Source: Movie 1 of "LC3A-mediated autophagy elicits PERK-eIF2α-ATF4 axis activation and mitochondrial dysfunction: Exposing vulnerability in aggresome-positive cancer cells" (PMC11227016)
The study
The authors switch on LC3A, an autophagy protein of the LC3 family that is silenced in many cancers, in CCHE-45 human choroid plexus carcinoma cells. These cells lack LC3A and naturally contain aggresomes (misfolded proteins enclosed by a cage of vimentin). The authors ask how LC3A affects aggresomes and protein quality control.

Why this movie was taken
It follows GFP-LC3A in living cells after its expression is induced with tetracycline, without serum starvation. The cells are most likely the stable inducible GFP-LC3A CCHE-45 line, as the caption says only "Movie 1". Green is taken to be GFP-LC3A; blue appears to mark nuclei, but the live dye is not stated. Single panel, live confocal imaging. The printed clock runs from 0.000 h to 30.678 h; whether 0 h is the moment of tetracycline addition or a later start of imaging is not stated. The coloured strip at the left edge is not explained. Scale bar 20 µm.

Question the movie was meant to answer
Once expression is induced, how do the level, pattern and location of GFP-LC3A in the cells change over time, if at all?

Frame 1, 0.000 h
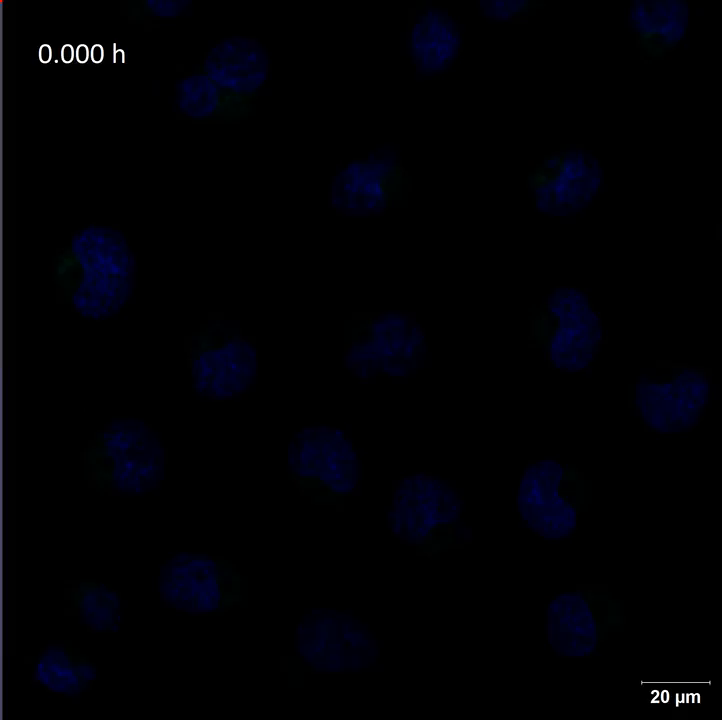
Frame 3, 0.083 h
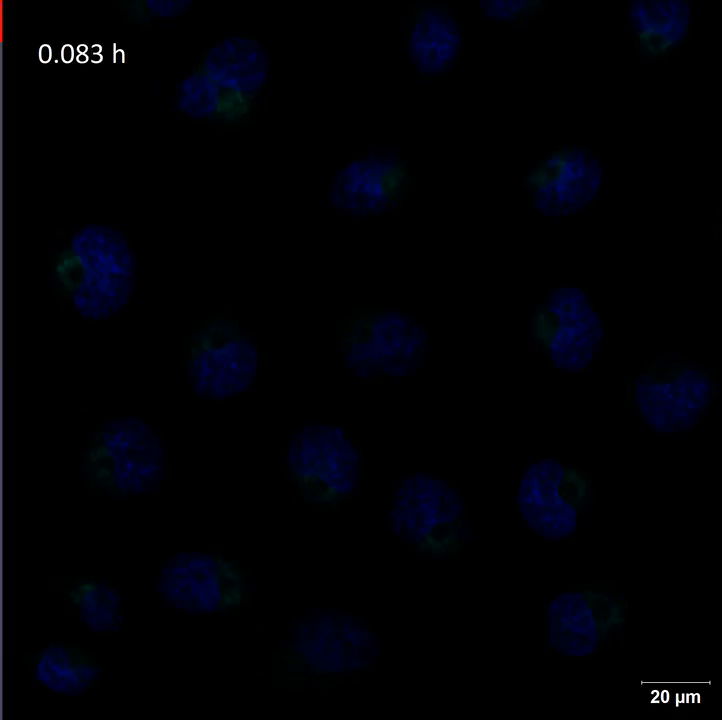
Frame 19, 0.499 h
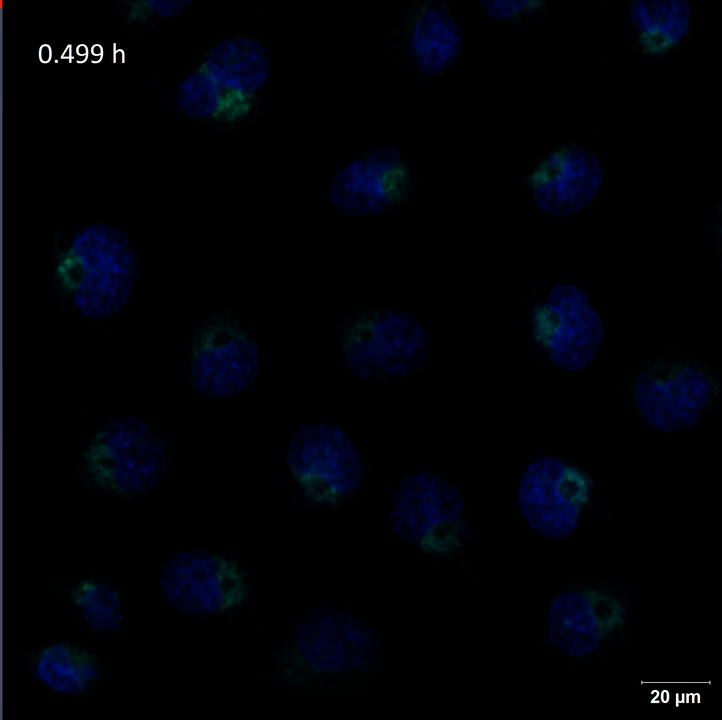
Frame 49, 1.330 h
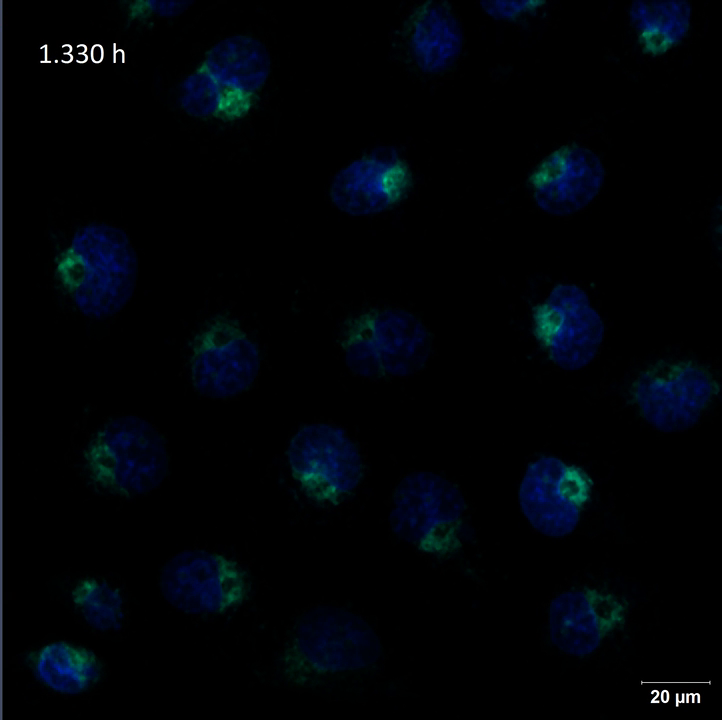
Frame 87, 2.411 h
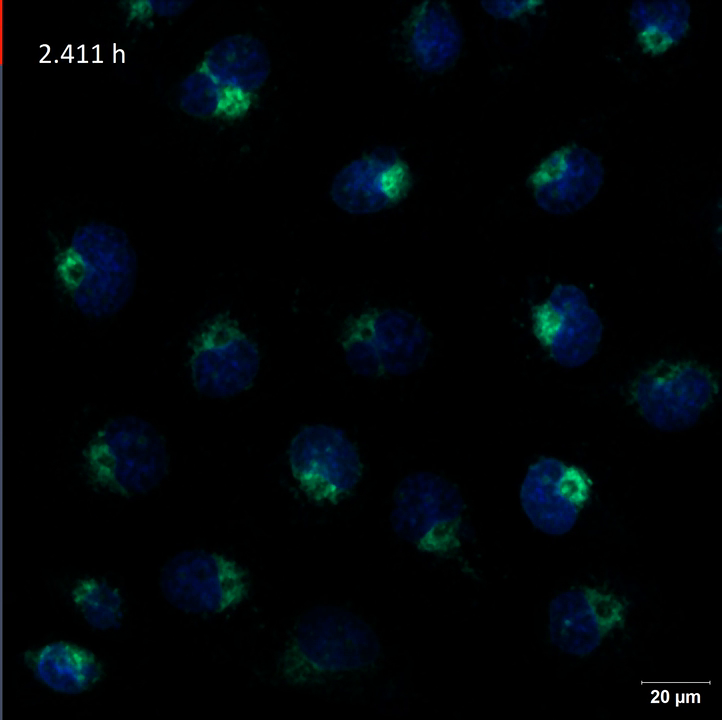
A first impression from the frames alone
The GFP channel rises almost at once and together in all cells, more like loading of a small molecule than new protein synthesis. Frames: from a nearly dark start, collars appear within minutes in nearly all cells, and the nuclear-dye signal also strengthens early. Established: tetracycline-driven transcription, translation and GFP maturation normally impose a lag and spread between cells. Tetracycline itself is fluorescent, with yellow-green emission, and accumulates in mitochondria and other membranes; DNA dyes can accumulate in lysosomes. Inference: part of the early mesh could be drug or dye entering perinuclear organelles. If tetracycline was added well before 0 h, or the first frames were out of focus or dim, a reporter explanation survives. Low inducer doses and 488 nm excitation would make drug fluorescence weak.

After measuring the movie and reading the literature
Early green glow may not be new protein
In one 31-hour movie, green light in all 19 measured cells grew at least 2.6-fold within five minutes, with extra blue light from the same structures in 18 of 19, so the first hour is a doubtful measure of newly made LC3A, although without control cells the cause cannot be settled.

No uninduced, dye-only or parental control exists among the movies, so the cause of this signal is untested. What follows concerns one field of 19 measured cells.

Tetracycline-driven LC3A must be transcribed, translated and folded before it glows, so induction should start with a lag (established). Here collar green rises 2.6-4.0-fold by the next image, five minutes later, in 19 of 19 cells and then climbs nearly linearly, with extrapolated starts within 0.3 h of clock zero. The nuclear dye gains 40% and levels off inside an hour. The observation is confirmed, with two cautions: the first frame is dim and blocky, and a shared jump at 2.41-2.58 h matches a change in sampling.

The specific reading, drug entering organelles, is unlikely. Tetracycline was used at 1 ug/ml for at least 24 h and the described live protocol begins 24 h after induction. The authors date nuclear signal in Movies 1 and 2 to beyond 50 h, which this 30.7 h clock reaches only if it started about 20 h or more after induction. Cells induced for a day should not look dark, unless black level hides a baseline. That test came out mixed: slope does not predict zero crossing, but cells brighter at frame 1 cross earlier (rho -0.51, p=0.027), as a hidden baseline could give.

The broader doubt, that the early signal is not only new protein, has support. Early collars carry extra blue with mesh texture in 18 of 19 cells, and it persists after matching green level and distance from the nucleus. GFP does not explain that second emitter; dye, endogenous fluorescence or drug could. It does not prove that the green is something other than GFP.

The cells also move little. Mesh pattern is kept (r above 0.5) in 14 of 14 cells over about 10.7 h, but in only 7 of 14 by the end. Movie 2 at matched scale falls to 0.31-0.58 in 27 min early on, yet holds 0.80-0.86 later, so immobility is suggestive and viability is unknown. Movie 2's two cells also brighten 4.5-6.2-fold within 80 min while already expressing, so fast green rises need not mark induction; spreading or focus may contribute.

Hoechst photoconversion is a published false-green artefact, but the early collars lie outside nuclei and late nuclear green tracks early blue only weakly.

I put a mainly imaging-start signal at about 45%, genuine GFP-LC3A with a hidden baseline at about 40%, tetracycline at 5%. The modest message: do not read induction kinetics from this opening without controls. Fig. S1D could not be opened.

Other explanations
1. Real GFP-LC3A accumulation, with an earlier baseline hidden by black level or poor first frames: about 40%. For: blot-verified inducible line, collars around dark aggresome-like centres, slopes differ fivefold, rho -0.51 between frame-1 level and zero crossing. Against: slope does not predict zero crossing (rho +0.29, p=0.23), no general lag; early blue is not explained by GFP.
2. Tetracycline loading, the first reader's specific idea: about 5%. For: prompt, two-coloured mesh. Against: 1 ug/ml, in the medium at least 24 h by Methods; green rises to about 12 h. Fresh addition at clock 0 is not excluded, and the drug was not tested.
3. Hoechst/DAPI photoconversion: about 5% as main cause. For: known, late nuclear blue falls while green rises. Against: early green lies outside nuclei; early nuclear blue correlates only weakly with late nuclear green (median r 0.30, 19 nuclei).
4. Focus, laser warm-up or gain alone: about 5%. For: shared step at 2.41-2.58 h and blocky frame 1. Against: about 20-fold green with only +40% nuclear blue, continuous rise.

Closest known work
Nearest opened: PMC6392149, where Hoechst exposed to a 405 nm laser turns green and imitates GFP recruitment. Same: a blue dye channel can create false green. Different: it is nuclear, local and high power. What is left here is only a caution about one movie: an early two-colour perinuclear mesh in 18/19 cells of unknown source. PMC11227016 (opened): same movie, no first-hour kinetics in the passages read. PMC3284545 (opened): ionizing radiation raises green autofluorescence linked to FAD/NADH and mitochondria; different stress and timing. PMC5556083 (opened): LC3A in CCHE-45 collects around aggresomes in fixed cells; supports the GFP-LC3A rival. PMC3127819 (opened): Tet-regulated reporter model including a maturation step; CHO switch-off, so only general support. PMC4246133 (abstract only): UV turns Hoechst 33258 into a green emitter.

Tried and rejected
Drift as cause: rejected. 597 frames as independent: rejected, about 200 distinct images. Rise per exposure versus per hour: inconclusive because a step sits at the cadence change. Nuclear haze or a simple green display colour as cause of early collar blue: insufficient after distance and level matching, though one of 19 cells disagrees and the late slopes also differ slightly, about 0.45 versus 0.55. Hidden-baseline test: mixed, slope rho +0.29 (p=0.23), frame-1 level rho -0.51 (p=0.027). Photoconversion as cause of collars: rejected. First Movie 2 texture comparison ignored its finer pixels; at matched scale the difference shrinks and depends on phase. Searches on tetracycline fluorescence and Tet-On lag gave no direct match.

